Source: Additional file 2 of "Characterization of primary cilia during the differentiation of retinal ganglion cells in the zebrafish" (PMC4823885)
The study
The authors use confocal time-lapse and electron microscopy to describe primary cilia in the zebrafish embryo retina around the time retinal ganglion cells (RGCs) are generated, and test what cilia do there.

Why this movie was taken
It is part of the live description of cilia in single young RGC neuroblasts, with no knock-down. Cells from atoh7:gap-RFP/Arl13b-GFP embryos were transplanted into unlabelled wild-type hosts, giving mosaic retinas, filmed from about 30 h post-fertilization. Magenta: membrane RFP in RGC progenitors and neuroblasts. Green: Arl13b-GFP, a marker of the ciliary axoneme. Single panel, 3D projection of a confocal stack; apical is up, basal down. Labels: asterisk, cell body of the followed neuroblast; pc, primary cilium; ap, apical process; ax, axonal outgrowth. The clock is hrs:min, 00:00 to 13:50, apparently 10 min per step; some frames are repeated, probably as pauses. No scale bar is visible in the supplied frames.

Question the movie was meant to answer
Is a primary cilium visible in this neuroblast over time, and where in the cell does it lie as the cell's shape changes?

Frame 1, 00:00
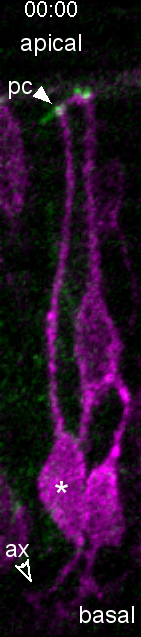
The retina at this stage is a pseudostratified neuroepithelium, in which cells span from the apical surface, facing the pigment epithelium, to the basal lamina. Cells that switch on atoh7 can become retinal ganglion cells: in earlier work, the newborn neuroblast moves its soma basally while an apical process keeps it attached, then loses that process at about the time it sends out an axon from its basal side [PMC3087191, PMC5767219]. The centrosome normally stays at the process tip, where its mother centriole can template a primary cilium. Arl13b-GFP marks the ciliary membrane and axoneme, so this movie can test whether the cilium persists and travels with the retracting tip. Membrane RFP outlines the few donor cells among unlabelled host cells.

The followed neuroblast is already well into this transition. Its rounded soma lies basally, yet a long, thin process still reaches the apical surface, where an Arl13b-positive rod projects obliquely from its tip. The cell is therefore ciliated and still apically attached, with its cilium about three quarters of the retinal thickness away from its soma. Fine basal processes, including the labelled axonal outgrowth, suggest that axon formation has begun before detachment. An adjacent donor endfoot carries its own pair of Arl13b spots, distinct from the followed cell's rod. Neighbouring donor cells, one with its soma midway up, are probably at different stages; the projection makes some of their connections ambiguous.

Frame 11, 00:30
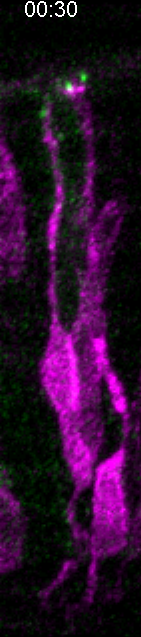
The neuroblast's soma moves back toward the apical side, so its basal position was not yet final. At 00:10 the cell body is lengthening and only slightly displaced. By 00:30 it is a spindle whose widest part has risen by roughly a quarter of the retinal thickness, joined to the basal neurites by a newly drawn-out thin process. The neighbouring basal soma stays put, so tissue drift is unlikely. In other zebrafish retinas, ganglion cells that have reached the basal side go through a slower fine-positioning phase with random movements [PMC5767219], and this excursion may belong to it. Actomyosin or microtubule forces in the neuroblast could drive the shift, but crowding by neighbours could also push it, and the movie cannot separate these.

The apical process still reaches close to the apical surface, so the soma is moving between two largely maintained ends. The cilium is a clear rod at the tip at 00:10 and at 00:20 a bright spot there with a fainter extension, swung more parallel to the process. Only a small, weak Arl13b spot remains at 00:30. The axoneme may have shortened, or it may simply be tilted in the projection or faint. The ciliary signal stays apical and does not follow the soma.

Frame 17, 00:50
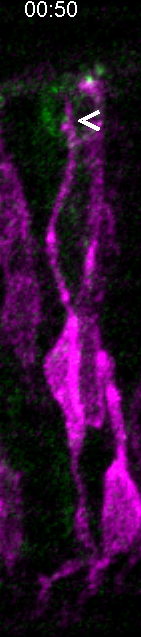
The neuroblast is probably starting to release its apical attachment, although detachment is not yet a steady withdrawal. By 00:40 its apical process (ap) ends in a blunt, slightly swollen tip short of the apical surface and leans toward the neighbouring process. At 00:50 a thin extension reaches back up above that swelling. This could be renewed protrusion, a membrane thread left by retraction, or a bent tip seen from a different angle. Loosening of junctions at the endfoot would free the tip to move this way, but junctions are unlabelled here.

The soma's widest part now barely moves. Instead its basal end narrows and draws up, lengthening the thin process to the basal neurites, so the earlier apical shift is slowing.

No discrete cilium can be assigned to the tip: Arl13b is an elongated streak beside and above it at 00:40, then a haze. The axoneme may be disassembled, out of focus or unresolved. In chick neural tube, detaching neurons shed most of the ciliary membrane and keep only a small Arl13b particle at the tip [PMC7252506]; shedding here is possible but not shown. The bright apical spots sit on the neighbouring endfoot, so they do not show this cell's cilium.

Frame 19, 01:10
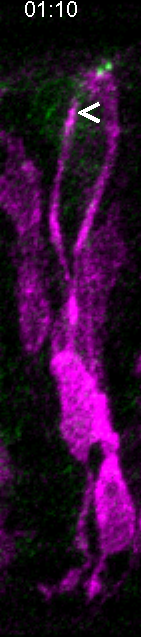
The neuroblast's soma has stopped moving apically and is rounding up, perhaps starting to settle back basally. Its tapered apical shoulder broadens and drops at 01:00. By 01:10 its basal end has also blunted and sits slightly lower, so some of this is reshaping rather than travel. Relaxing contractile tension or pressure from neighbours could explain it. The soma now overlaps the basal neighbour's thick process in the projection; apparent contact does not mean the cells have joined.

The apical process straightens and loses its swollen tip, but does not shorten: it still ends just below the apical surface, angled toward the neighbouring endfoot. This favours a bent or remodelling tip over steady retraction at 00:50, and leaves full detachment unproven, because a faint membrane bridge could persist.

No discrete Arl13b rod appears at the tip, only a faint streak in the haze beside it. The two bright apical spots belong to the neighbouring endfoot, which has carried such a pair since the start, when this cell's own rod was separate.

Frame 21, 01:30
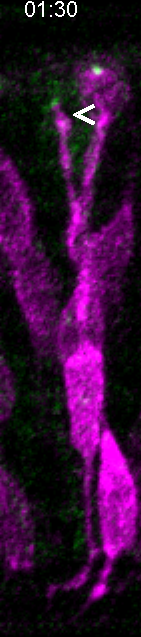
The neuroblast probably still carries Arl13b at the end of its apical process, so the earlier loss of a discrete signal is weak evidence for cilium disassembly. At 01:20 a short Arl13b streak lies just beyond the blunt tip, and by 01:30 a small spot caps a fine extension above a renewed swelling. This fits a short or tilted cilium on a mobile tip, though the signal is faint against the haze and could belong to an unlabelled neighbour. The tip stays below the apical surface without clearly shortening, so it looks paused and remodelling. The bright apical spot remains on the adjacent, rounded endfoot.

The two apical processes now come together farther apically than before. They may be lying alongside one another as neighbours shift, or simply overlapping in the projection.

The soma sinks a little further and leans over its basal neighbour at 01:20, then by 01:30 stands clear and slightly higher again, with its thin basal process intact. Its basal settling is therefore brief and reversible.

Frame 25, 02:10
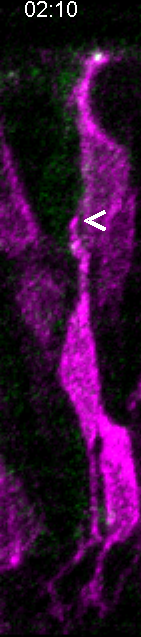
The neuroblast has now released its apical attachment and is withdrawing its process. The tip drops sharply by 01:40, slows at 01:50, drops again by 02:00, then nearly stops, leaving it well below the apical surface. The soma does not descend with it, so the process itself is shortening, probably by actomyosin contraction and membrane reabsorption once junctional anchorage is lost. The 01:30 pause therefore preceded detachment rather than lasting attachment.

Faint Arl13b accompanies the tip at 01:40 and 01:50, is not distinct at 02:00, and reappears as a small spot in the swelling just below the tip at 02:10. This favours a short cilium, or its remnant, being carried down with the tip, though such weak signal cannot establish axoneme length or continuity. The neighbour stays apically attached with a bright Arl13b spot, so this withdrawal is specific to the followed cell. Its basal neurites persist, keeping axonal outgrowth anchored basally as the apical end retracts.

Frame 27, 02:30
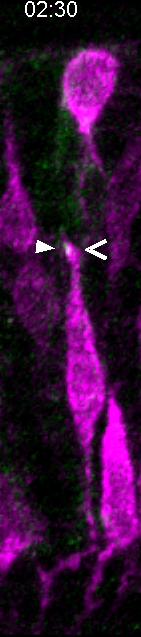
The followed neuroblast keeps reeling in its detached apical process, now slowly and steadily, with its cilium probably still at the end. The tip drops by a similar small step each 10 minutes while the soma holds its level, so the process is still shortening. The tip is briefly forked at 02:20, suggesting active membrane remodelling, then compacts by 02:30 around a distinct Arl13b spot. Its return at the very tip strengthens the case that a short cilium travels with the process, although axoneme length remains unresolved. The basal neurites persist.

The neighbour behaves differently. Its soma rushes apically and by 02:30 is round against the surface, trailing a thin basal process. This fits premitotic nuclear migration and mitotic rounding, so it is probably a progenitor, although no division is visible yet. Its apical Arl13b spot is gone from 02:20, consistent with the cilium disassembly known to precede mitosis, but focus or masking by the soma could also hide it.

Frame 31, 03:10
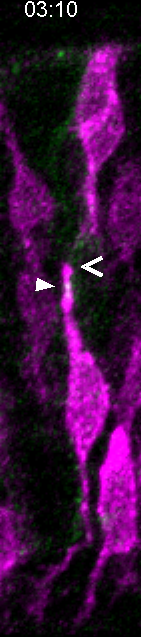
The neuroblast keeps shortening its apical process, but in steps: the tip holds through 02:40, drops by 02:50, then stays near that level and reshapes. It tapers into a faint thread at 02:50 and 03:00, and by 03:10 ends in a compact knob on a thin neck, as expected if membrane is still being reabsorbed. From 03:00 the soma settles slightly basally while the basal neurites hold their position, so it now contributes a little to the descent.

Arl13b lies just below the tip at 02:40, is indistinct at 02:50, returns at 03:00 as a distinct spot where the thread meets the thicker process, and by 03:10 is a short streak in the neck behind the knob. The cilium, and probably its basal body, therefore travels with the process but not always at its extreme end, refining my last note. The streak could lie alongside the process or within a membrane pocket.

The apical neighbour stays round at 02:40, then elongates and moves basally. A line crosses its soma at 03:10, possibly a boundary between overlapping daughters, but no cleavage is visible.

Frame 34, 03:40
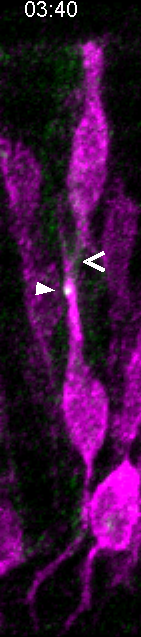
The neuroblast pauses its retraction and instead remodels the end of its apical process. By 03:20 it has a thin thread beyond the earlier knob, bent toward the apical neighbour's basal process. The thread shortens by 03:40 but remains visible, faintly. It may be a new protrusion or tethered membrane; overlap with the neighbour's process makes its true end uncertain. The soma and Arl13b signal shift slightly apically together, then return, so the process shows no net shortening.

Arl13b condenses from a streak into a compact, bright spot at the base of this thread, where the thicker process begins. Its persistence in all four time points strengthens the case for a retained cilium set behind the tip, although a rod seen end-on would also look like a spot.

The apical neighbour's dividing line resolves into two overlapping lobes, supporting two cells, possibly daughters. By 03:40 a single spindle is evident, so division remains unproven. The basal neighbour rounds up, drawing in its apical taper, while both cells keep their basal neurites.

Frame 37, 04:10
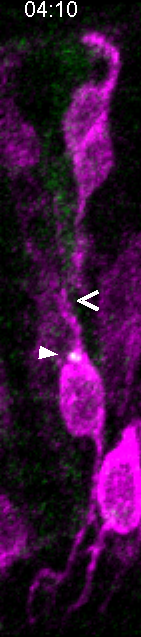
The neuroblast resumes withdrawing its apical end, and its cilium reaches the soma. The Arl13b spot moves a little basally by 03:50, more by 04:00, when it sits in a short knob, and fastest by 04:10, when it abuts the apical pole of the cell body. The soma does not descend, so the thick process between them has been absorbed.

A thin thread still extends apically from the cilium at 04:10, longer than at 04:00. The cilium, and probably its basal body, has therefore been drawn in ahead of the last membrane, perhaps by microtubule motors acting on the centrosome. The thread could be trailing or newly protruded, and overlap with the neighbour's basal process obscures its end.

The soma broadens basally, then rounds up by 04:10 on a thin stalk, with its basal neurites retained.

The apical neighbour again shows two lobes split by an oblique boundary, strengthening the two-cell reading, while its apical process bends into a hook.

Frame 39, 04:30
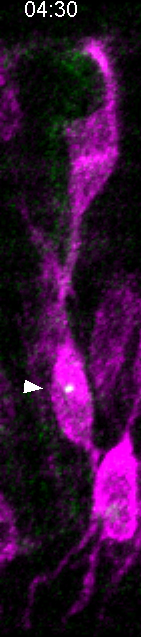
The neuroblast now carries its cilium within the outline of its soma, so the cilium has moved past the apical pole rather than staying at the process base. Arl13b drops quickly by 04:20, as a short oblique streak, then only slightly more by 04:30, as a compact bright spot. The soma does not descend with it. Known ciliary anchorage suggests that the basal body came too, probably pulled by microtubule motors. The projection cannot tell a cilium lying on the cell surface from one in a membrane pocket.

The soma lengthens, with membrane-rich cytoplasm apical to the spot and a dimmer region, probably nucleus, mostly basal to it. A tapered apical process persists, so process membrane outlasts ciliary withdrawal; by 04:30 its end merges with crossing neighbouring processes. The basal neurites remain.

In the apical neighbour, the dividing boundary turns from oblique to nearly transverse, further supporting two overlapping cells.

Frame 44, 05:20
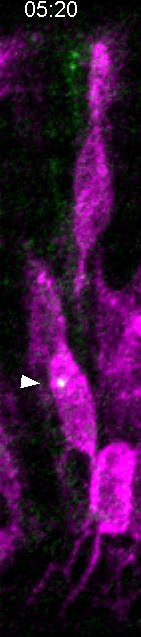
The neuroblast now keeps its cilium beside its soma, ending the long basal journey: Arl13b shifts slightly basally by 04:50, holds near mid-soma until 05:10, then returns to the apical third of the cell body by 05:20. Because the soma outline stays almost level, the cilium, probably with its basal body, seems to move locally within or along the cell. Its shape alternates between an oblique streak and a compact spot, more consistent with a short rod changing angle than with growth or loss.

The last apical process membrane is probably being absorbed. It overlapped the apical neighbour's basal process until 05:00, but by 05:20 a gap separates the two, leaving a short taper; the dim column above could be another donor cell. The basal neurites persist.

The apical neighbour moves basally, stretching and straightening its apical process, as expected for interkinetic nuclear return. Its internal boundary fades after 04:40 and one spindle remains, which two cells overlapping in depth could also produce, so this does not settle the two-cell question. The basal neighbour loses its apical taper and becomes flat-topped.

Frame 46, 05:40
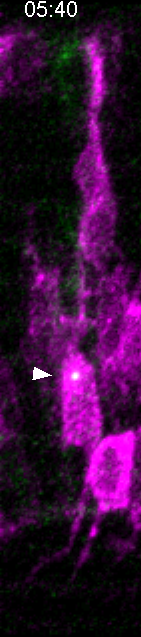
The neuroblast absorbs what is left of its apical taper and becomes a short, blunt-ended cell body with its cilium near the apical pole. At 05:30 the soma still narrows to an apical point; by 05:40 that shoulder is much flatter, while the basal end hardly moves. The Arl13b spot shifts slightly apically by 05:30, then holds, so the pole comes closer to the cilium mainly because membrane is taken up. The cilium remains a bright, compact spot, suggesting it is being kept rather than disassembled after retraction.

At 05:30 a second thin process leaves the soma's basal end, on the far side of a dark oval that separates it from the basal neighbour; it is no longer clear at 05:40. The basal neighbour's soma and the neurite ends all shift a little apically, probably tissue drift or rearrangement rather than neurite withdrawal. Both neurites persist, and one carries a bright bead, possibly a membrane-rich varicosity; overlap obscures which cell owns it.

The apical neighbour's soma again shows two lobes at 05:40, reopening the two-cell reading, although a constricted single soma is possible. Its thin basal process now reaches close to the neuroblast's apex, so the earlier gap was not stable.

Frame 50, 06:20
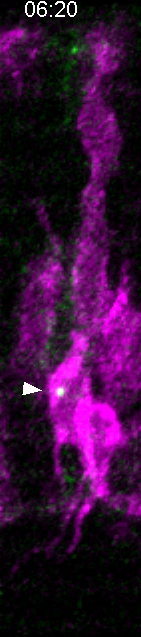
The neuroblast keeps remodelling its apical end after ciliary withdrawal. Its taper regrows by 05:50, so the blunting I reported at 05:40 was not final absorption. The Arl13b spot holds near the base of this taper until 06:10, then drops to mid-soma by 06:20 as the apical membrane extends and tilts. The cilium is therefore kept but not fixed to the leading apical membrane; its basal body may be repositioning, although rotation of the cell could contribute.

From 06:00, the thin basal process glimpsed at 05:30 is visible again, bowing around the dark oval, probably an unlabelled host cell, and linking this soma more convincingly to a neurite. The basal neighbour's soma shifts apically, becoming a teardrop on a thick basal stalk, while the neurites persist. This resembles the neuroblast's earlier excursion, with crowding again a possible cause.

The apical neighbour's two lobes move apart, one apically and the other lengthening basally, strongly favouring two cells, though not proving they are sisters.

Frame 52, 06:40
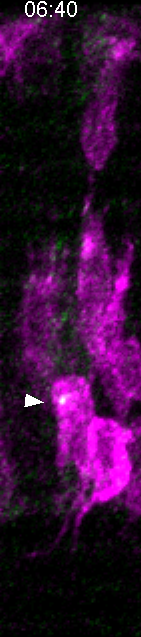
The neuroblast withdraws its renewed apical taper and again becomes blunt-ended, so this pole is still cycling between extension and absorption. The taper persists at 06:30, merging with the basal process of the cell above, then is gone by 06:40. Arl13b holds its level before shifting only slightly basally, so the cilium ends up close to the flattened pole mainly because membrane retracts toward it. This weakens active basal body repositioning as the explanation for its mid-soma position at 06:20. The spot remains distinct, though less bright.

The basal neighbour reverses its apical excursion: its soma lengthens down its stalk at 06:30, then broadens basally by 06:40, absorbing most of the stalk. The neuroblast's soma also extends basally, encroaching on the dark oval, and its bowed process is no longer distinct. Both neurites persist, perhaps acting as basal tethers.

The two cells above separate further, leaving only a thin thread between them. This supports two somata, but the thread may be either cell's process and does not establish sisterhood.

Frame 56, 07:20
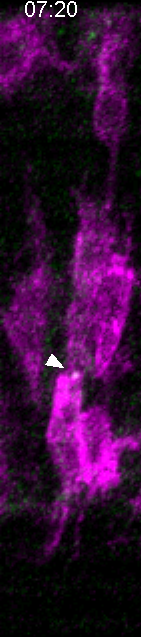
The neuroblast's cilium changes place abruptly after a slow phase, so it remains mobile well after process withdrawal. Arl13b moves slightly basally by 06:50 and sits at the lateral edge of the soma by 07:00, where it dims at 07:10. By 07:20 a distinct spot lies at the apical pole. If this is the same cilium, its basal body may have been repositioned by microtubule forces; rotation of the cell could contribute, as the soma also narrows and tapers basally. Ten-minute sampling leaves the path unseen. The apical pole rises and falls only slightly, so membrane retraction alone does not explain this shift.

The basal neighbour reshapes its basal end, forking at 07:00, then broadening; by 07:20 a lateral arm appears, perhaps its own neurite or an overlapping cell. Neurites remain anchored basally.

Above, the middle cell briefly shows its own apical process at 07:00, passing beside the upper soma. By 07:20 the upper cell shows a separate basal process, further supporting two cells.

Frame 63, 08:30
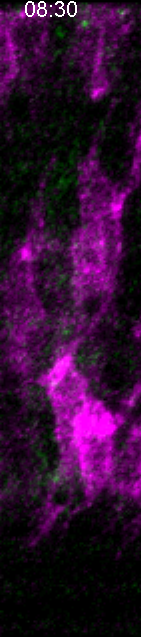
The neuroblast's cilium keeps moving around the soma in both directions, long after process withdrawal. Arl13b slips from the apical pole by 07:30, reaches mid-soma beside the basal neighbour at 07:40, and is back near the pole at 07:50. By 08:00 it lies on the cell's opposite lateral edge, stays there at 08:10, and brightens at 08:20 beneath a membrane-rich apical cap. That cap stays apical at 07:40, so pole retraction cannot explain the dip. Microtubule-driven basal body movement or cell rotation could, though at 07:40 the spot might belong to the neighbour. At 08:30 no distinct spot is visible, but one time point is weak evidence for disassembly.

The apical pole changes from a blunt knob to a lateral point, then an oblique taper by 08:30, so protrusion continues without a stable apical process. The basal neurites persist.

The basal neighbour's lateral arm thins and turns apically, possibly a process of its own. Above, the middle cell develops a forked apical end by 08:10, while the uppermost cell descends, then withdraws toward the surface.

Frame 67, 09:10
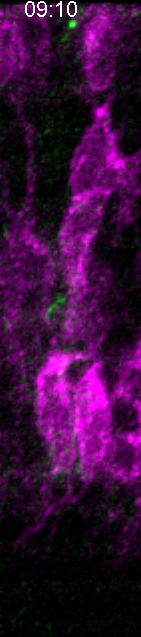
The neuroblast and its basal neighbour become columnar and settle side by side, probably packing into the forming ganglion cell layer. The neuroblast's oblique taper becomes a broad, blunt apex by 09:10. Its neighbour sends thin arms apically around dark, RFP-negative cells by 08:50, then broadens into a shoulder almost level with the neuroblast, so its earlier lateral arm may have been a process squeezed between cells. Their somata hold their basal positions, with neurites still extending beneath.

Arl13b does not resolve as a clear spot in the neuroblast, only as faint patches near its apical side and later within the soma. A streak appears above it at 08:50 and is a distinct, longer rod by 09:10. Without a visible process linking it to this soma, it more likely belongs to another cell, possibly an RFP-negative donor; ciliary loss is unproven.

Above, the middle cell's broad body resolves into two lobes by 09:00, with a sharp transverse boundary by 09:10, probably separating overlapping cells.

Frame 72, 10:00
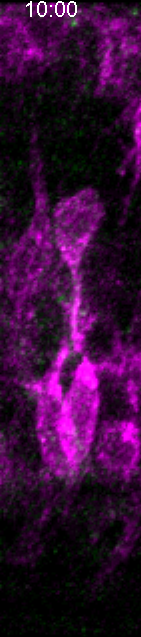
The neuroblast and its basal neighbour hold their basal positions but keep changing shape, so their packing is not yet fixed. Their blocky somata taper basally and overlap by 09:50, with membrane-rich caps still at their apices. One apex sends out a bright lateral arm at 09:50 that thins to faint membrane by 10:00, when the other extends apically around a dark, probably unlabelled cell. The faint membrane may be a thinned arm or another cell, so a full withdrawal is not shown. Neurites persist beneath, so the axonal side appears stable while the apical poles still explore or yield to neighbours.

The Arl13b rod above them stays distinct through 09:20, then becomes a faint patch or spot beside the middle cell's basal process. No clear cilium is assignable to the neuroblast; tilt, focus or shortening could explain the weak signal.

Above, the transverse boundary proves to separate two cells: the upper one slides sideways from 09:30, touches only at a corner by 09:40, then leaves most of the view. The remaining cell becomes a teardrop as its basal portion thins into a long process, probably as cytoplasm gathers around the nucleus. Its end overlaps the pair, so contact is unproven.

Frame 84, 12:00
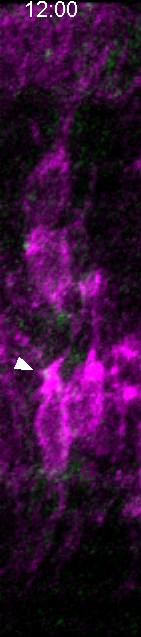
The cilium becomes identifiable again in one of the paired basal cells, presumably the followed neuroblast, arguing against permanent loss after 08:30. Arl13b is not distinct there through 11:00; a small spot at its apex at 11:10 is only a candidate, and a haze remains at 11:20. From 11:30 the authors' arrowhead marks a patch in the membrane-rich apical cap. It is a compact spot on the side facing the neighbour at 11:40 and on the opposite edge at 11:50, fainter there by 12:00. The basal body may have moved, or the cell turned; a newly assembled cilium is also possible.

The pair's apices alternately lean and blunt until 11:00. Both bases then lift, and from 11:40 they separate: the neighbour's stays higher, while the ciliated cell extends basally into a tapering column above a neurite. This fits axon-side polarity with an apical cilium, though neurite ownership remains ambiguous.

Above, the teardrop cell's basal process thickens at 10:20. Its soma is round by 10:40 and descends a little from 11:00, keeping its apical process, probably through nuclear migration.

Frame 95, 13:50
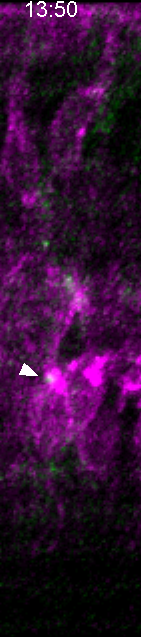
The presumed followed neuroblast now keeps its cilium at its apical pole, ending the wandering of earlier hours. A distinct Arl13b spot sits on the same lateral edge of the membrane-rich cap at 12:20 to 12:50 and again at 13:30 to 13:50. Between these times it lies farther into the cap, as a spot at 13:00 and a short, weaker streak at 13:10 and 13:20, as expected for a short rod changing angle. This suggests a basal body settled opposite the axon, although a gap in tracking before 11:30 leaves continuity with the original cilium unproven.

The soma shortens from a basally tapering column by 12:40 and settles beside its neighbour, both holding their basal positions. The neurite below becomes faint and intermittent after 12:50 but is still visible at 13:40; the soma's membrane RFP has also dimmed by about a third since 11:00, so weaker label is likelier than retraction. The neighbour's cap extends thin apical processes at 12:50 and an oblique arm at 13:10, mostly gone by 13:30; these could be early dendritic exploration.

Above, a second Arl13b spot tops branching membrane from 13:10. A thin strand reaches toward the pair, but the spot probably belongs to another cell.

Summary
A young ganglion cell neuroblast gives up its apical attachment while its basal side forms an axon, and its cilium reports where the centrosome probably sits during that change. At 00:00 the soma lies basally, early basal neurites are present, and an Arl13b rod stands at the tip of a long apical process. The soma rebounds apically by about a quarter of the retinal thickness within 30 minutes, before the tip clearly lets go. From 01:40 the process shortens in steps with pauses, and Arl13b comes down with it, reaching the soma at 04:10 and lying within its outline by 04:20. Neurites persist basally throughout this withdrawal. Meanwhile an attached neighbour loses its Arl13b spot at 02:20 and rounds at the apical surface by 02:30; two separable cells later occupy its place, which fits a progenitor division, though cleavage is not seen. From about 05:20 to 08:20 the neuroblast's apical pole extends and blunts repeatedly while the cilium shifts around the soma. The cell then packs beside its basal neighbour. After a gap in ciliary tracking, Arl13b reappears in the apical cap at 11:30 and is mostly distinct there to 13:50. Actomyosin and microtubule forces probably drive these movements, but neither is labelled.

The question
The movie answers this partly, though convincingly for the retraction phase. A cilium is visible at the apical process tip at 00:00–00:20, with a small spot at 00:30. Arl13b probably caps the tip at 01:20–01:30 and accompanies the withdrawing process, at or just behind its tip, at 02:10–04:10, weak only at 02:20 and 02:50. It lies at mid-soma around 04:50–05:10, is near the apical pole at 05:40 and 07:20, and occupies the apical cap from 11:30 to 13:50, faint at 12:10. Thus the cilium is mostly apical, with excursions to mid-soma. It cannot be assigned confidently at 00:40–01:10 or from 08:30 to about 11:20, so unbroken persistence and identity with the late cilium remain unproven. In chick neural tube, detaching neurons shed most of the cilium, keep an Arl13b particle and rebuild from it during withdrawal [PMC7252506]; the weak interval here fits that sequence, but focus and tilt could explain it too. The late gap recurs in another neuroblast of the same study, unmarked for about four hours before an apical spot returns, so temporary loss deserves testing. Projection also hides the cilium's true length and membrane position.

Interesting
1. The cilium enters the soma ahead of the last apical membrane: a thread extends beyond it at 03:20–04:20, longest at the end. In another movie of the study the cilium descends while the process tip is still near the apical surface. The centrosome may be pulled inward rather than merely carried by the shortening tip. Fairly sure of the order, not of the cause. Test: image centrin and membrane in single cells, then inhibit dynein or myosin II.

2. The cilium wanders after retraction, notably at 06:50–08:20, before settling apically. Earlier work found static, apical centrosomes in normal ganglion cells and centrosomes roaming the soma only without laminin α1 [PMC3087191], so this is unexpected. The cell may be repositioning its centrosome, or simply rotating. Movement is fairly certain, its cause is not. Test: track centrosome, Golgi and nucleus together in three dimensions at one-minute intervals.

3. The soma rebounds apically by 00:30 despite basal neurites, and the basal neighbour makes a similar excursion at 06:20. This may be the fine positioning described after basal translocation, which usually ends when axons grow [PMC5767219]; here it happens with an axonal outgrowth already labelled. The movement is clear; the mechanism, perhaps crowding, is a guess. Test: label all nuclei and membranes, then change local crowding or ablate the basal process.

